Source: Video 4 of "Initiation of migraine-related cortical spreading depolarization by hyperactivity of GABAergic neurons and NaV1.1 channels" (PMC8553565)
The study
The authors use acute mouse brain slices, living mice and a computational model to ask how spreading depolarizations, slow waves of intense depolarization linked to migraine aura, begin, and whether GABAergic neurons and the sodium channel NaV1.1 play a part.

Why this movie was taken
It tests how the hippocampus responds to a standard chemical stimulus, for comparison with other brain areas. A brief puff of 130 mM KCl (500 ms, 10 PSI; puff solutions in the Methods also contain Fastgreen dye) is delivered from the left pipette; the right pipette is the extracellular field potential electrode. Slices come from mice 4 to 6 weeks old; the genotype of this slice is not stated. No fluorescent marker is used: the camera records transmitted light (intrinsic optical signal). Left panel, raw images; right panel, the same field processed to highlight changes in the signal. Clock in min:sec, 00:00 to 00:44; recorded at 5 images/s. No scale bar in the frames; the exact moment of the puff is not stated.

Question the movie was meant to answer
Does the optical signal change after the KCl puff, and if so when, where, and how does it develop over time?

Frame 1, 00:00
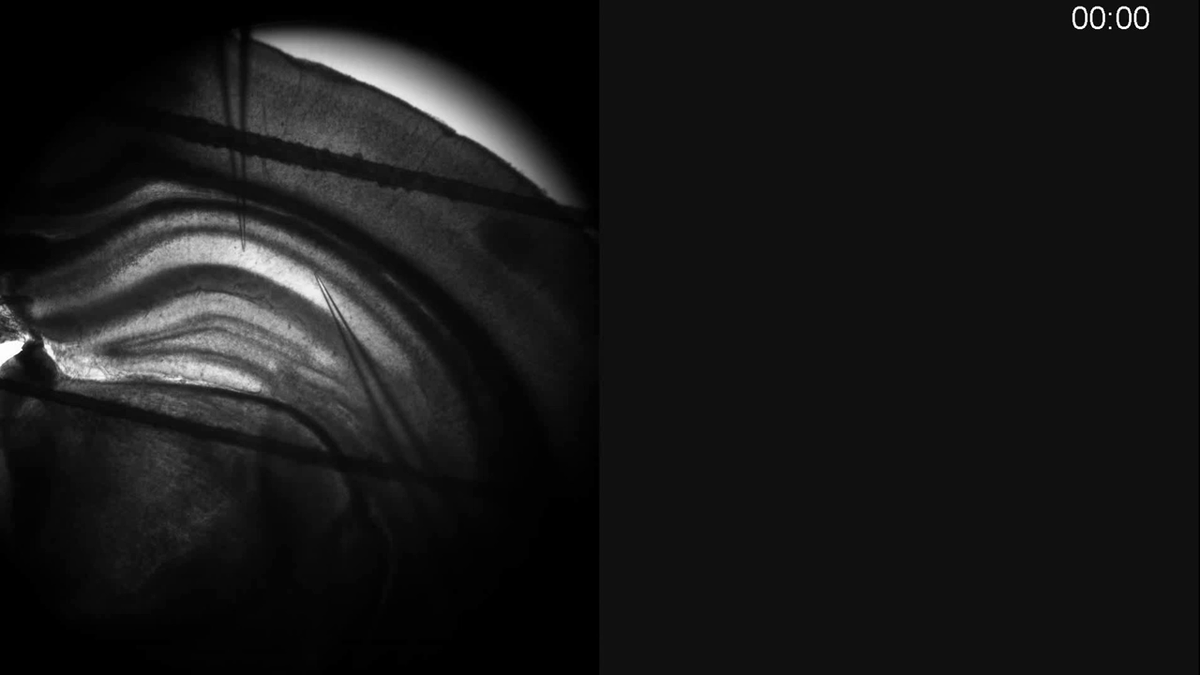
This is an acute mouse brain slice through the dorsal hippocampus, still alive, with neocortex above it and the fibre-rich white matter between them. Transmitted light alone reveals the layers: myelinated tracts scatter light and look dark, while CA1 stratum radiatum, packed with pyramidal cell dendrites and Schaffer collateral synapses, transmits well. The dentate gyrus lies below, beyond a darker band that is probably stratum lacunosum-moleculare. Both pipette tips appear to sit in CA1, in or near stratum radiatum, a short distance apart along the layer.

At rest, Na+/K+-ATPase and astrocytes keep extracellular K+ at a few millimolar, and inhibition restrains pyramidal cell firing. A puff of 130 mM KCl should overwhelm this locally. If enough neurons depolarize, released K+ and glutamate can recruit their neighbours, and a spreading depolarization travels at millimetres per minute. Ion and water entry then swells cells and dendrites, altering light scattering, so the optical signal reports the wave indirectly. Diffusing KCl or Fastgreen would instead be expected to stay near the puffing tip.

For now the tissue appears to be at baseline: its layers are distinct and the processed panel is uniform, with no detectable change. That blank panel may simply be the reference for the processing, so it cannot exclude ongoing activity.

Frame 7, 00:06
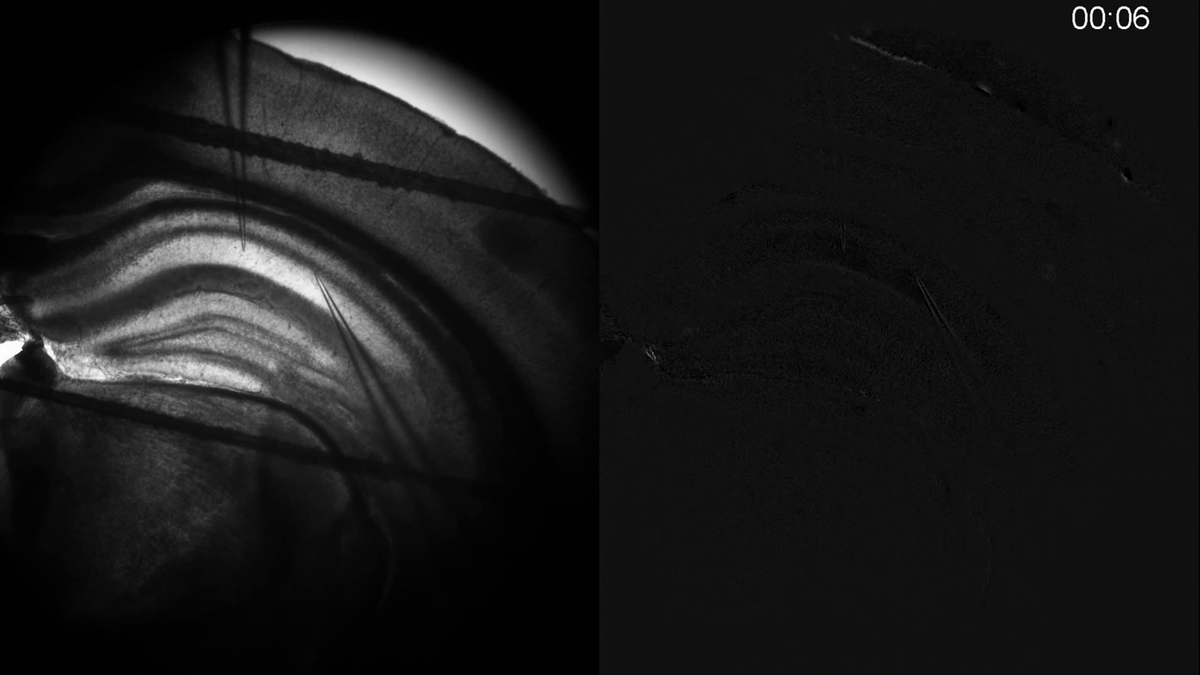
CA1 has not launched a spreading depolarization that the light can detect: over these six seconds no front leaves the puffing pipette, and the raw layers look the same. The processed panel now carries faint texture everywhere, which supports the idea that its initial blankness was just the reference image.

The one place to watch is stratum radiatum between the two tips, which looks very slightly darker by 00:05 to 00:06. This is barely above the flicker, and similar dark specks come and go elsewhere in the slice, probably material drifting in the bath. Fine outlines of the pipettes and the slice edge suggest small movements, so I would not call it a response.

If the puff has already been given, which the movie does not tell us, local K+ may be rising while Na+/K+-ATPase and astrocytes still contain it. Equally, the slice may be unstimulated. A genuine wave should strengthen and advance along the layer.

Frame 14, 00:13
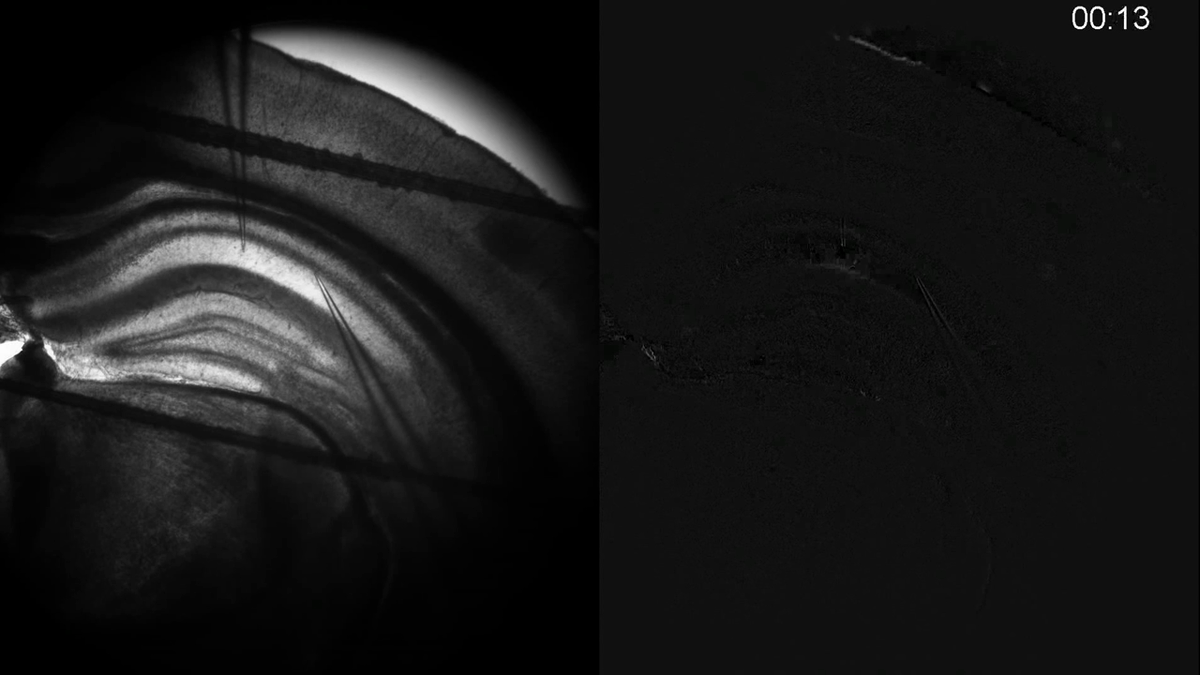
CA1 has probably just received the KCl puff. Between 00:12 and 00:13 the tissue at the puffing tip changes abruptly: a patch of stratum radiatum turns mottled and darker, and a thin bright line appears along the layer's deep border, facing the dentate gyrus. Nothing comparable happens at the recording electrode.

This need not be depolarization yet. The pressure pulse probably pushes the soft tissue aside, and moving translucent radiatum over the darker neighbouring band would produce just such a bright edge. Fastgreen absorbing light could add to the darkening. Meanwhile, K+ near the tip should be collapsing the K+ gradient, depolarizing dendrites and Schaffer collateral terminals and releasing glutamate, but light cannot show these steps directly.

The faint darkening between the tips stayed essentially steady until 00:12, so it was probably baseline, and the slice was likely unstimulated until now. Mechanical displacement should relax, whereas a spreading depolarization should grow and leave the puff site.

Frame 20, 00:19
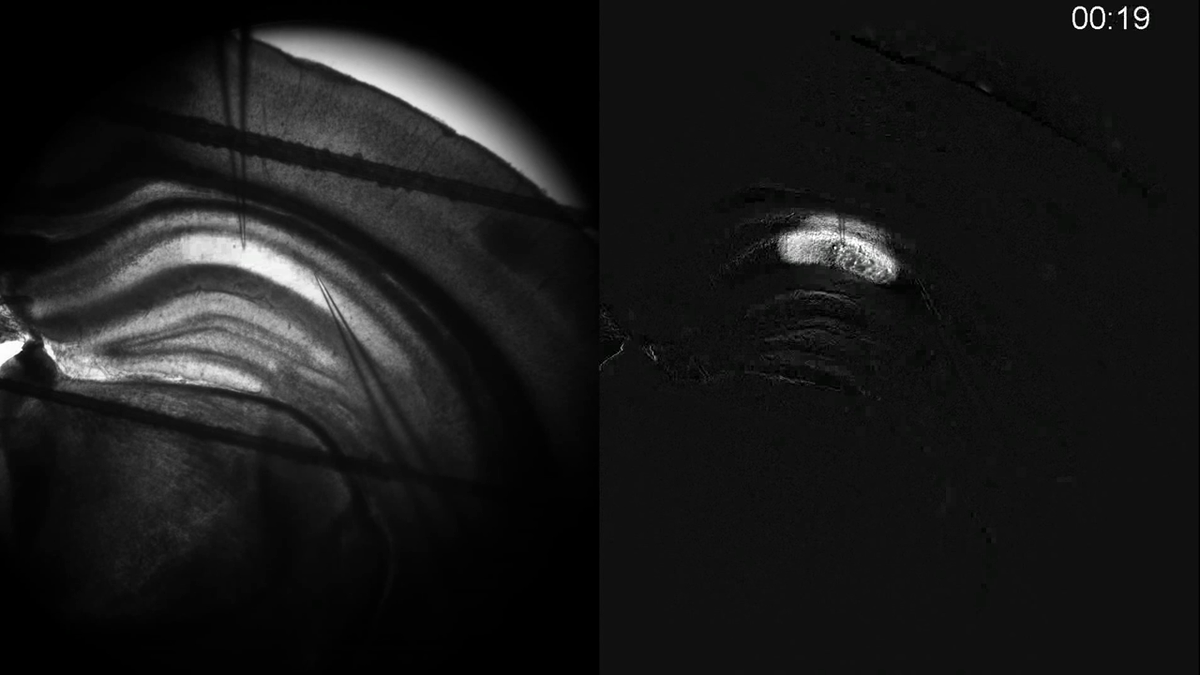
CA1 has ignited a spreading depolarization. At 00:14 the tissue around the puffing tip is only mottled, with no net gain in light, but from 00:15 stratum radiatum there transmits more. The bright patch fills most of the layer's depth by 00:16, then advances along it both ways with sharp fronts at a steady pace through 00:19. The midline front covers about half the layer's depth each second and the outer one about 0.4. Diffusing KCl should slow and fade, and Fastgreen should darken the tissue. If radiatum is about 0.2 mm thick, the fronts run at very roughly 5 to 6 mm per minute; waves in other mouse hippocampal slices averaged 4.4, range 2.6 to 8.6 (PMC8663723).

Underneath, depolarized dendrites are probably releasing K+ and glutamate that recruit neighbours, while NMDA receptors and other channels admit Na+ and Ca2+. Water probably follows; swelling of neurons and glia is known to make tissue more transparent (PMC3137632). By 00:18 to 00:19 a second bright band appears across the pyramidal cell layer, probably in stratum oriens, where the same neurons have basal dendrites; it starts about three seconds after radiatum.

The front has almost reached the recording electrode. The dentate shows only faint layer outlines, suggesting slight tissue shift.

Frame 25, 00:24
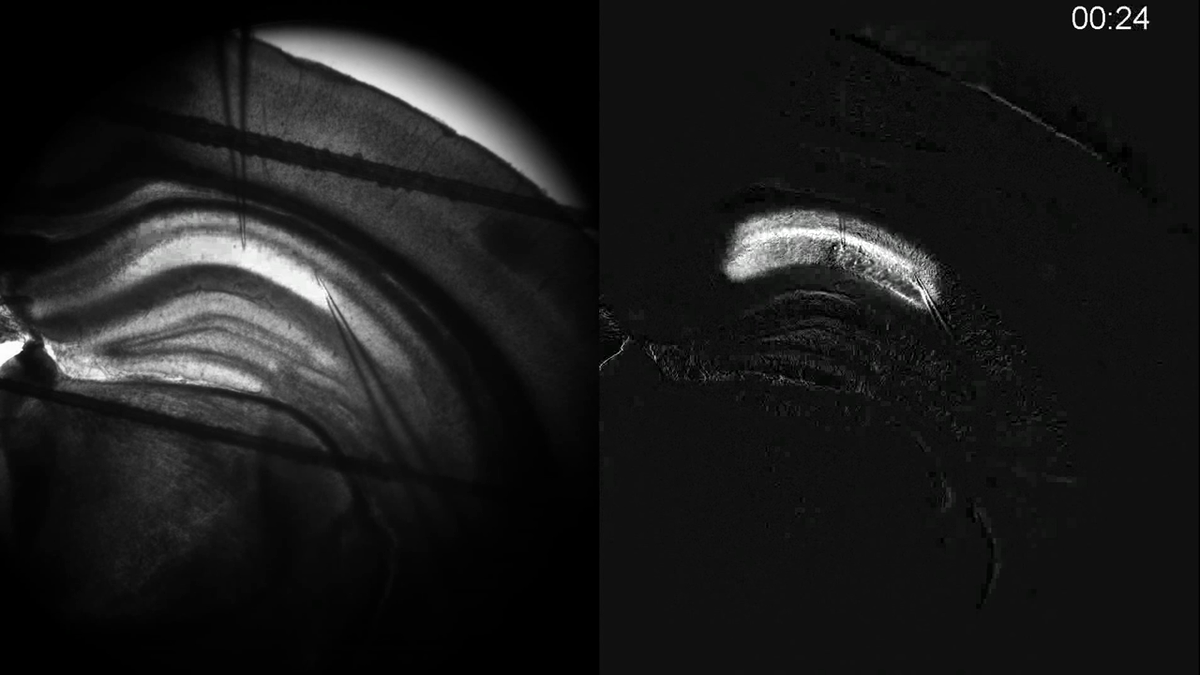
The spreading depolarization now engages CA1 pyramidal neurons across both dendritic layers and reaches the recording electrode at about 00:21 to 00:22. Both fronts keep their earlier pace, so the tissue is still regenerating the wave far from the puff. The stratum oriens front travels in parallel with that in radiatum: it has made up part of its initial lag of more than three seconds but still trails by about two seconds toward the midline and a little less on the outer side. This fits recruitment of basal dendrites through the same cells, though K+ and glutamate diffusing across the cell body layer could do it too.

The strongest change becomes a thin strip along the pyramidal cell layer, where transmitted light rises by more than half, against about a tenth to a fifth in radiatum. Packed somata scatter light at rest, so their swelling, and that of proximal dendrites, may clear this layer most. Radiatum dims slightly within about two seconds of the front's passage, possibly as dendrites bead and scatter more light; between the tips, near-saturated raw brightness may also hide further gain.

No comparable front enters the dentate. Its layer outlines and the sharpened electrode outline suggest that the slice is slowly shifting, perhaps pushed by swelling.

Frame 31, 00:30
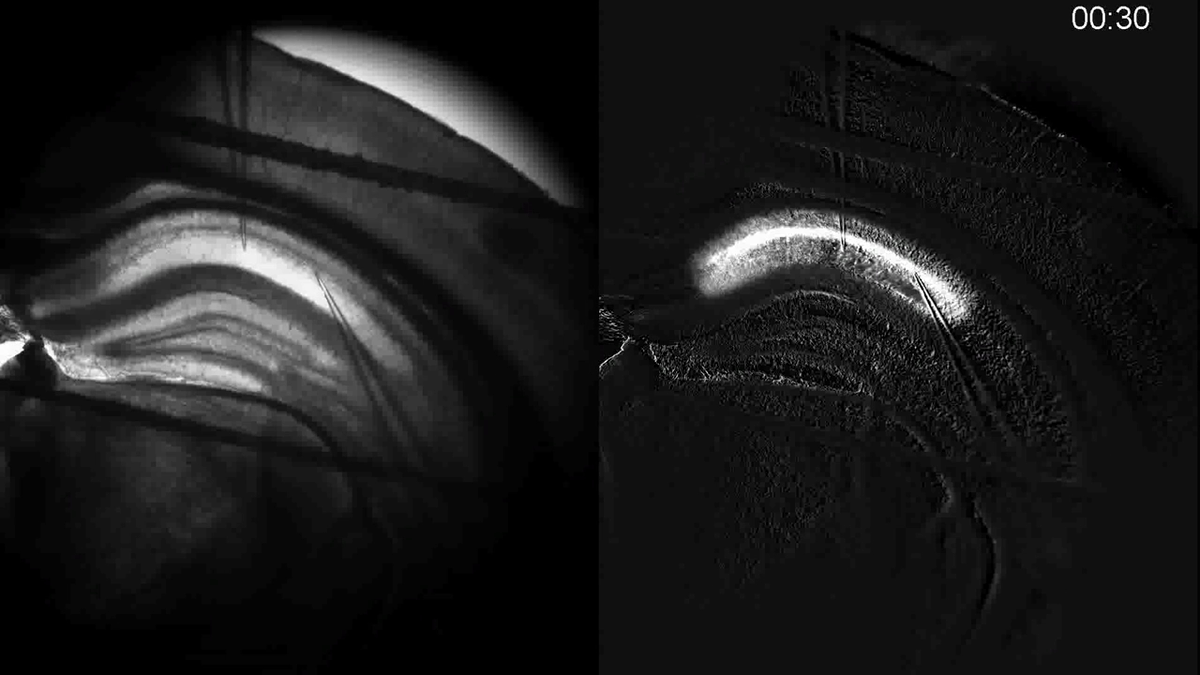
The spreading depolarization in CA1 is losing its drive. Both fronts, toward the midline and past the recording electrode, hold their pace until about 00:25, then their steps shrink: the midline front falls to about a tenth of its former speed by 00:29 to 00:30, and the outer one to less than half. Newly released K+ and glutamate probably no longer outrun uptake by Na+/K+-ATPase and astrocytes. The outer front may be nearing CA2, but a fixed barrier there is not assured: in mouse slices in low-Mg2+, raised-K+ solution, waves start in CA3 and run on into CA1 (PMC8663723). Dimmer illumination at the flanks could also hide a weak front.

Behind the fronts, the strip along the pyramidal layer lengthens and is still gaining, so cells there are probably still swelling. Radiatum, after its early dip, holds nearly level, while oriens fades weakly beside it, consistent with slight dendritic beading or early recovery.

At 00:30 texture appears abruptly across cortex and pipettes, but this is a refresh of the compressed video that reveals a gradual sideways slide of the slice, not a sudden tissue event or spread of the wave.

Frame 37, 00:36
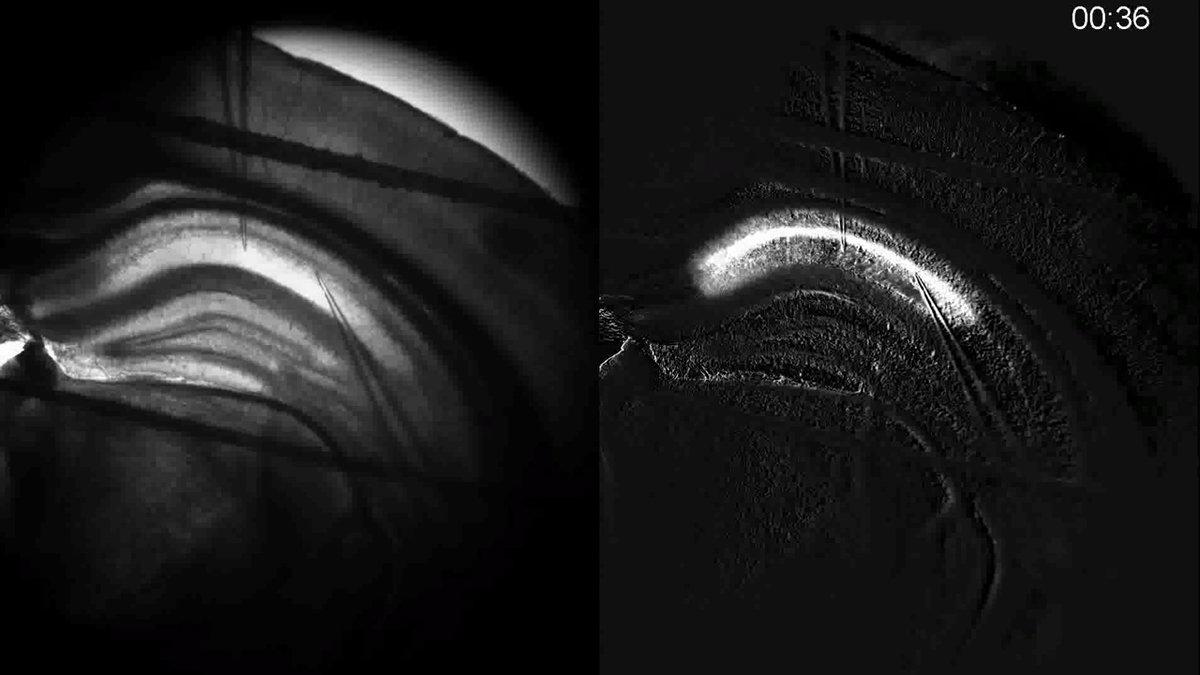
The spreading depolarization has almost stopped expanding, and CA1 is now holding a swollen zone rather than igniting new tissue. The midline front stays put from 00:30 to 00:36, while the front beyond the recording electrode creeps outward, most clearly along the pyramidal layer, gaining less than half of radiatum's depth in six seconds and fading to a stop by about 00:35. Both have stalled at roughly similar distances from the puff, which weakens my suggestion of a CA2 border: K+ and glutamate release may simply be failing to bring tissue to threshold on either side. The centred illumination could still hide weak fronts.

Behind them, the strip along the pyramidal layer persists undiminished and radiatum holds nearly steady, with at most slight dimming toward the midline. Water probably leaves slowly, because Na+/K+-ATPase must first restore the ion gradients, so swelling can outlast the moving wave. Light alone cannot show whether these neurons have repolarized.

The dentate and cortex still show no front. Their texture deepens only slightly, consistent with the slice continuing a slow sideways slide of very small extent.

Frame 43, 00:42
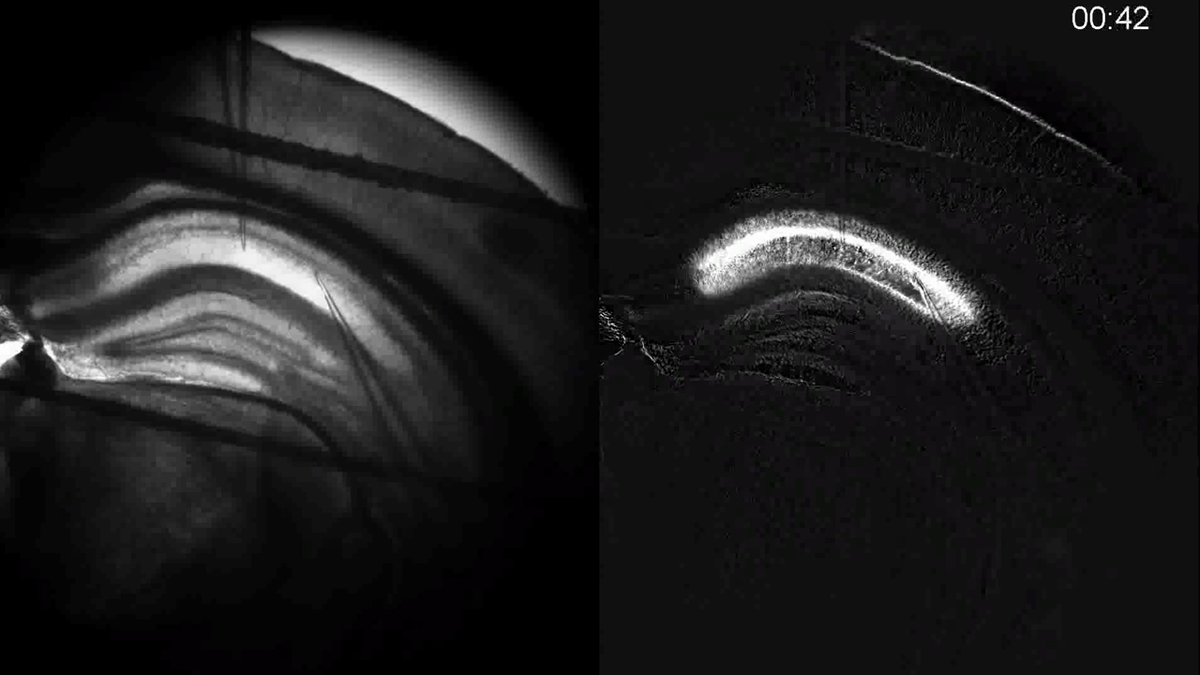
CA1 now holds the territory it invaded: from 00:36 to 00:42 neither front advances or retreats appreciably, so the depolarization has stopped igniting new tissue. The strip along the pyramidal layer stays strong, so cells there probably remain swollen, as expected while Na+/K+-ATPase is still restoring ion gradients.

Stratum radiatum looks uneven. Its middle depth is dimmer and mottled between the tips, while a line along its deep border, faint at first, strengthens steadily. The light changes at the border itself, with little change in mid-radiatum or in the dark band beyond, as if the edge has moved toward the dentate by a few hundredths of the layer's depth. Swollen CA1 pushing radiatum over the darker band would do this, although swelling concentrated at the border remains possible. Dendritic beading could help keep the middle dim, but the dimmest wedge lies where raw brightness is nearly saturated.

The texture across cortex and dentate fades because the slice slides back toward its starting position, and this return probably helps unmask the border line. Stratum oriens hardly changes meanwhile, so its slight apparent gain is not a new response. The cortical edge brightens as a thin outline only, suggesting slice movement rather than a wave.

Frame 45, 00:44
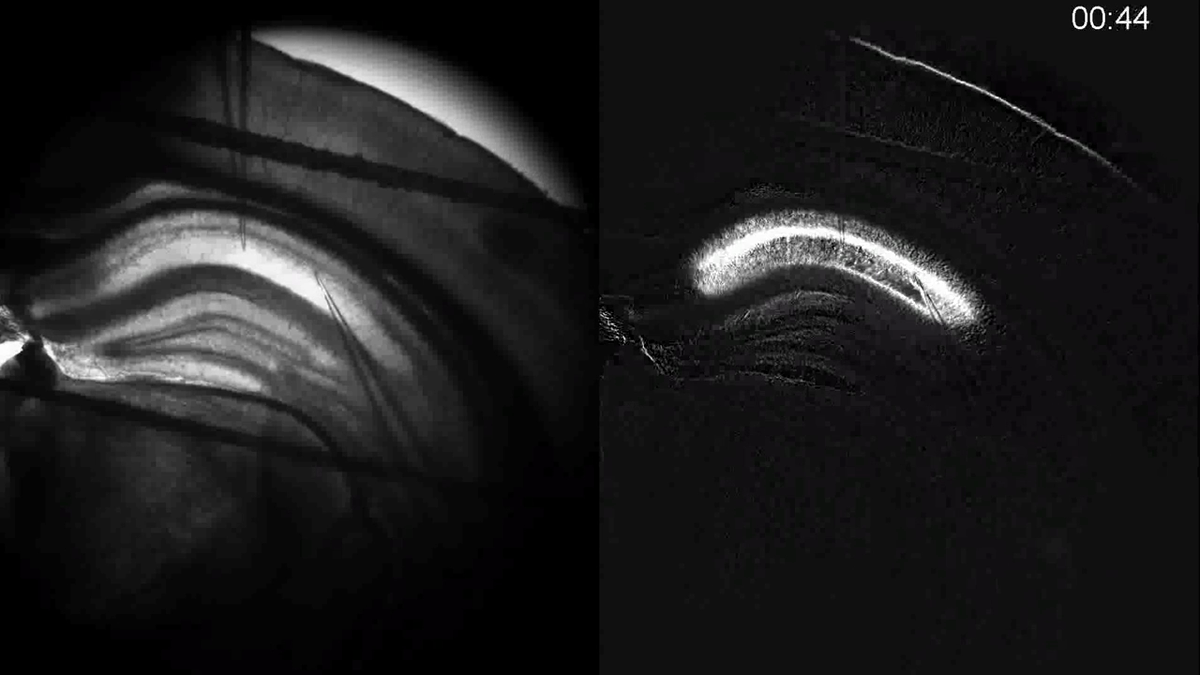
CA1 ends the movie still holding its swollen zone: over these last two seconds neither front moves appreciably, and the strip along the pyramidal layer and the line at the deep border of radiatum stay strong. The optical change has now lasted almost 30 seconds since ignition, far longer than the 500 ms puff. Cells there have therefore probably not yet shed the water they took up, although light cannot say whether they have repolarized.

The faint mottling ahead of the outer front shrinks back while the bright front stays in place. The slice has slid back almost to its starting position, so this is the movement pattern cancelling rather than tissue recovering. The brightness gained along the pyramidal layer during the slow outward creep remains after the slice has returned, so that creep was probably a true last advance of the wave.

The dentate and cortex never showed a propagating front, so the detectable wave remained confined to part of CA1. Recovery, if it occurs, lies beyond this recording.

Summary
CA1 neurons normally stay polarized because Na+/K+-ATPase and astrocytes keep extracellular K+ low. A strong local K+ load can overwhelm this, and K+ and glutamate from depolarized cells then recruit neighbours. The accompanying ion and water entry probably swells cells, and swollen neurons and glia make tissue more transparent (PMC3137632).

CA1 stayed at baseline until 00:12. Abrupt mottling at the puffing tip at 00:13 was probably the puff itself. From 00:15 stratum radiatum brightened there, and fronts ran both ways along the layer at a steady pace until about 00:25, very roughly 5 to 6 mm per minute if radiatum is 0.2 mm thick, slightly faster toward the midline. Stratum oriens followed from about 00:18, and the front reached the recording electrode at 00:21 to 00:22. Both fronts slowed after 00:25; the midline front stopped at about 00:30 and the outer one by about 00:35.

CA1 then held the invaded zone to 00:44, strongest along the pyramidal layer, so cells there probably stayed swollen. Neither dentate nor cortex showed a propagating front.

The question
Yes, the signal changes, and the movie shows clearly where and how. After the probable puff at 00:13, brightening begins at the puffing tip at 00:15, spreads through CA1 in both directions (00:16 to 00:25), slows (00:25 to 00:30), stalls and persists to 00:44. The sharp fronts, steady in speed and undimmed with distance at first, favour spreading depolarization over diffusing KCl or dye.

The answer is partial in three respects. The latency is uncertain because the puff is unmarked. Depolarization is inferred, because the field potential is not shown. Recovery lies beyond the recording. The slice also slides very slightly sideways, most by 00:36, and then back; a video refresh makes this look abrupt at 00:30, so fine texture outside CA1 is not a response. One slice cannot support comparison with other areas.

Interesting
Both fronts stall at roughly similar distances from the puff (00:30 to 00:36). Regeneration may fail as uptake outpaces K+ and glutamate release, rather than at a CA2 border. Confidence is moderate, since dim flanks could hide weak fronts. Moving the puff along CA1 under even illumination, with K+ electrodes, would separate fixed borders from fixed range.

The wave never visibly crosses into the dentate. The intervening band, probably stratum lacunosum-moleculare, or the dentate itself may resist recruitment, but not under all conditions: in mouse slices in low-Mg2+, raised-K+ solution, waves starting in CA3 do invade the dentate (PMC8663723). I am confident that no front is seen, but not why. Puffing KCl into the dentate and recording field potentials on both sides would test this.

Layers diverge: oriens lags radiatum by over three seconds at the puff and one to two seconds further out, the pyramidal strip gains most and persists, and radiatum dips within about two seconds of the front. Somata may stay swollen while dendrites bead. Confidence is high for the lag and low for beading, although the dip also occurs toward the midline, where raw brightness is not saturated. Late in the movie the deep border of radiatum appears displaced toward the dentate, possibly by swelling of CA1. Two-photon imaging of sparsely labelled pyramidal cells, with unsaturated transmitted light, would test both.

